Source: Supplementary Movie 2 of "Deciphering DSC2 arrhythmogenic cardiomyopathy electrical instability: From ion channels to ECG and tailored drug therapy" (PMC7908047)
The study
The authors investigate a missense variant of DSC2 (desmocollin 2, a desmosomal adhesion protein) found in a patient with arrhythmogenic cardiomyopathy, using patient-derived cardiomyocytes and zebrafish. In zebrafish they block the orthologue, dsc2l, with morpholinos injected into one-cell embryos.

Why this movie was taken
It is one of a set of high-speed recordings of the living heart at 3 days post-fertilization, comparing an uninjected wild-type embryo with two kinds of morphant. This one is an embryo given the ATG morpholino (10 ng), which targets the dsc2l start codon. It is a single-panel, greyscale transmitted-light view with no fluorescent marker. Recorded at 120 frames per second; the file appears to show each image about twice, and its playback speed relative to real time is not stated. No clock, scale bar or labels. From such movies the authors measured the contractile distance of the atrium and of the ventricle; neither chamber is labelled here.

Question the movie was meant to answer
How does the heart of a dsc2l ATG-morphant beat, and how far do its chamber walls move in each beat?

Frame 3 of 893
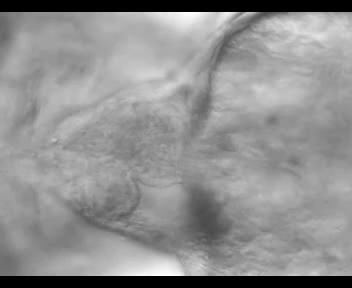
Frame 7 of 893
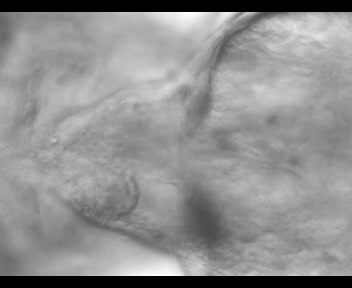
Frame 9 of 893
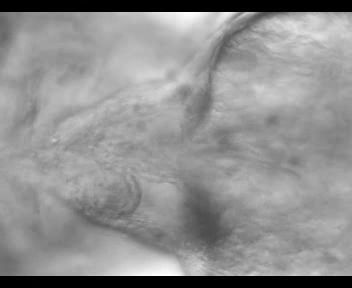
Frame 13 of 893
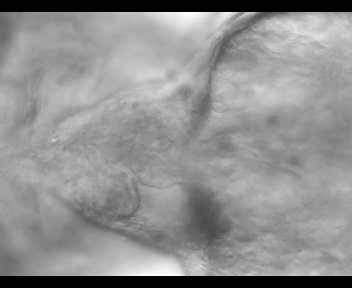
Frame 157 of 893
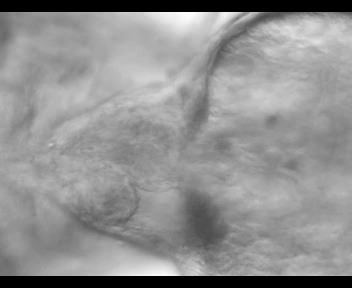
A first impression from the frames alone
The unanswered atrial impulse always arrives at the end of ventricular contraction. In the cycles examined (frames 7-13, about 142, about 609, about 877), the atrial squeeze that gets no response starts when the ventricle is near its most contracted; the next one, arriving in a relaxed ventricle, is followed by contraction. This fixed phase suggests a refractory limit, either from prolonged ventricular repolarisation (known to give 2:1 block in zERG-deficient zebrafish) or slow recovery of the canal. Random coupling failure would be expected to drop beats less regularly. Prolonged repolarisation would connect an adhesion gene to ion-channel behaviour, but that is inference from wall motion alone.

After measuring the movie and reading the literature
Every second atrial beat gets no ventricular answer
In one fish embryo with desmocollin knocked down, the outer ventricular wall contracted once for every two atrial squeezes in all 39 intervals counted, and the ignored squeeze began just after peak contraction; in the one normal embryo filmed, squeezes begin at almost the same delay with no sign of missed beats, so that timing alone does not explain the block.

Voltage, calcium and pacing tests are missing and cannot be run on this file, so what follows is a mechanical rhythm in one embryo; its cause is inferred.

The rhythm is real. After drift correction the large blood-filled chamber empties 80 times while the lower, thick-walled chamber contracts 40 times, and 39 of 39 intervals between ventricular peaks hold exactly two atrial squeezes. Half-rate motion is concentrated in the outer ventricular wall. That wall moves inward by about 6.9 pixels after a conducted squeeze and outward in 36 of 36 cycles after the other. Not every part is silent: the interior, and wall nearer the canal, also move with both squeezes, and one early ray shows a 12% excursion. This may be atrial pull or a partial basal response. The wild-type and splice-morphant movies show no half-rate signal, so the rhythm appears in one of two morphants.

The timing is also as reported. The unanswered squeeze starts about 0.08 atrial periods after peak ventricular contraction and is half-risen at 0.15, with the wall still about 92% contracted.

The inference from that timing is weaker. With a steady atrium, any 2:1 rhythm fixes the phase of the dropped beat; only random failure is excluded. In the wild-type embryo the next squeeze is half-risen 0.20 atrial periods after ventricular peak and 0.60 after ventricular onset, against 0.15 and 0.62 here, without missed beats in the spectrum. Allowing for conduction delay, the lost impulse would be due when the ventricle is about half relaxed (inference).

What differs is recovery: at the next squeeze the wild-type ventricle is about 32% contracted, the morphant's 92%, while the delay on answered beats is near normal (0.38 to 0.42 versus 0.40). A recovery limit in canal or ventricle is the best explanation, about 70%. Slow relaxation may equally reflect weak muscle, oedema or the halved rate. Long repolarisation causes 2:1 block in breakdance larvae, but the source paper found shortened action potentials with DSC2.

The passages read, Figure 2 and Table S1 report no block and one unaffected heart rate. If playback is 30 fps, the atrium beats about 161 and the ventricle about 80 per minute; only the former lies in the plotted range. Desmoplakin-null larvae have more atrial and fewer ventricular beats. The 2006 dsc2 morphant paper could not be read. What is left as new is one dsc2l morphant with a known kind of rhythm; counting chamber rates separately in the original recordings would test it.

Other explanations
1. Prolonged ventricular repolarisation, about 30% (within the 70%). For: slower relaxation of the outer wall; the known cause of 2:1 block in breakdance larvae. Against: the source paper reports shortened action potentials and short QT with DSC2, though in human cells and patients.
2. Slow recovery in the canal, about 40% (within the 70%). For: gives strict 2:1 without a ventricular action potential change (inference). Against: near-normal delay on conducted beats.
3. Partial ventricular response, excitation without contraction, or mechanical alternans, about 17%. For: inward motion near the canal after the unanswered squeeze, full-rate interior motion, slowed relaxation, 12% excursion on one early ray. Against: outer wall outward in 36 of 36; zero re-contraction on the main row; the motion coincides with atrial refilling, so passive pull is possible.
4. Fixed low-safety coupling rather than longer refractoriness, about 10%: a marginal connection can also lock at 2:1 (inference).
5. Morpholino toxicity or oedema upstream of any of these: cannot be excluded, one embryo.
6. Image artefact, under 3%: I-frame spacing near 12.5 kept images differs from the 11.2-image ventricular period; the wild-type file has no half-rate; the motion is visible in raw kymographs.

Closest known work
Nearest opened: PMC7844309, review; breakdance zERG mutants and hERG blockers give 2:1 block because the long ventricular action potential captures every other atrial beat. Same rhythm; different gene, voltage measured.
PMC10700616 (opened): dsp knockout larvae at 3 dpf have more atrial and fewer ventricular heartbeats. Same desmosome family; no 2:1 coupling in the passages read.
PMC9966228 (opened): review; dsc2, jup and dsp morphants with oedema, bradycardia, reduced contractility; no AV block listed for dsc2.
PMC12256823 (opened): cites popdc1/popdc2 morphants with second-degree AV block; different gene.
PMC3085091 (opened): DSC2 truncation loses connexin43 binding, slow right-ventricular conduction in a patient.
PMC1698714 (Heuser 2006, original dsc2 morphants): tried, not open; it could contain this.
Left as new: only that one dsc2l ATG-morphant shows a sustained 2:1 mechanical rhythm that the passages read do not report.

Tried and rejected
Dense optical flow gave about 1.5 px where the tracked wall moves 7 to 8 px; it failed its positive control, so its full-rate ventricular motion is not used as evidence either way. Edge tracking at rows 219-226 (early) and 196-203 (late) jumped between double wall lines. Mean ventricular brightness was nearly flat. Durations are ratios of the atrial period because playback rate is unverified. Wild-type folding rests on about 5 images per beat, with uneven but complete phase coverage (11 to 27 images per 5% bin); a noisier wild-type ray gave a half-rate ratio of 0.044 against 0.004 on the main one. Only every second file frame was available; no duplicates among kept frames.

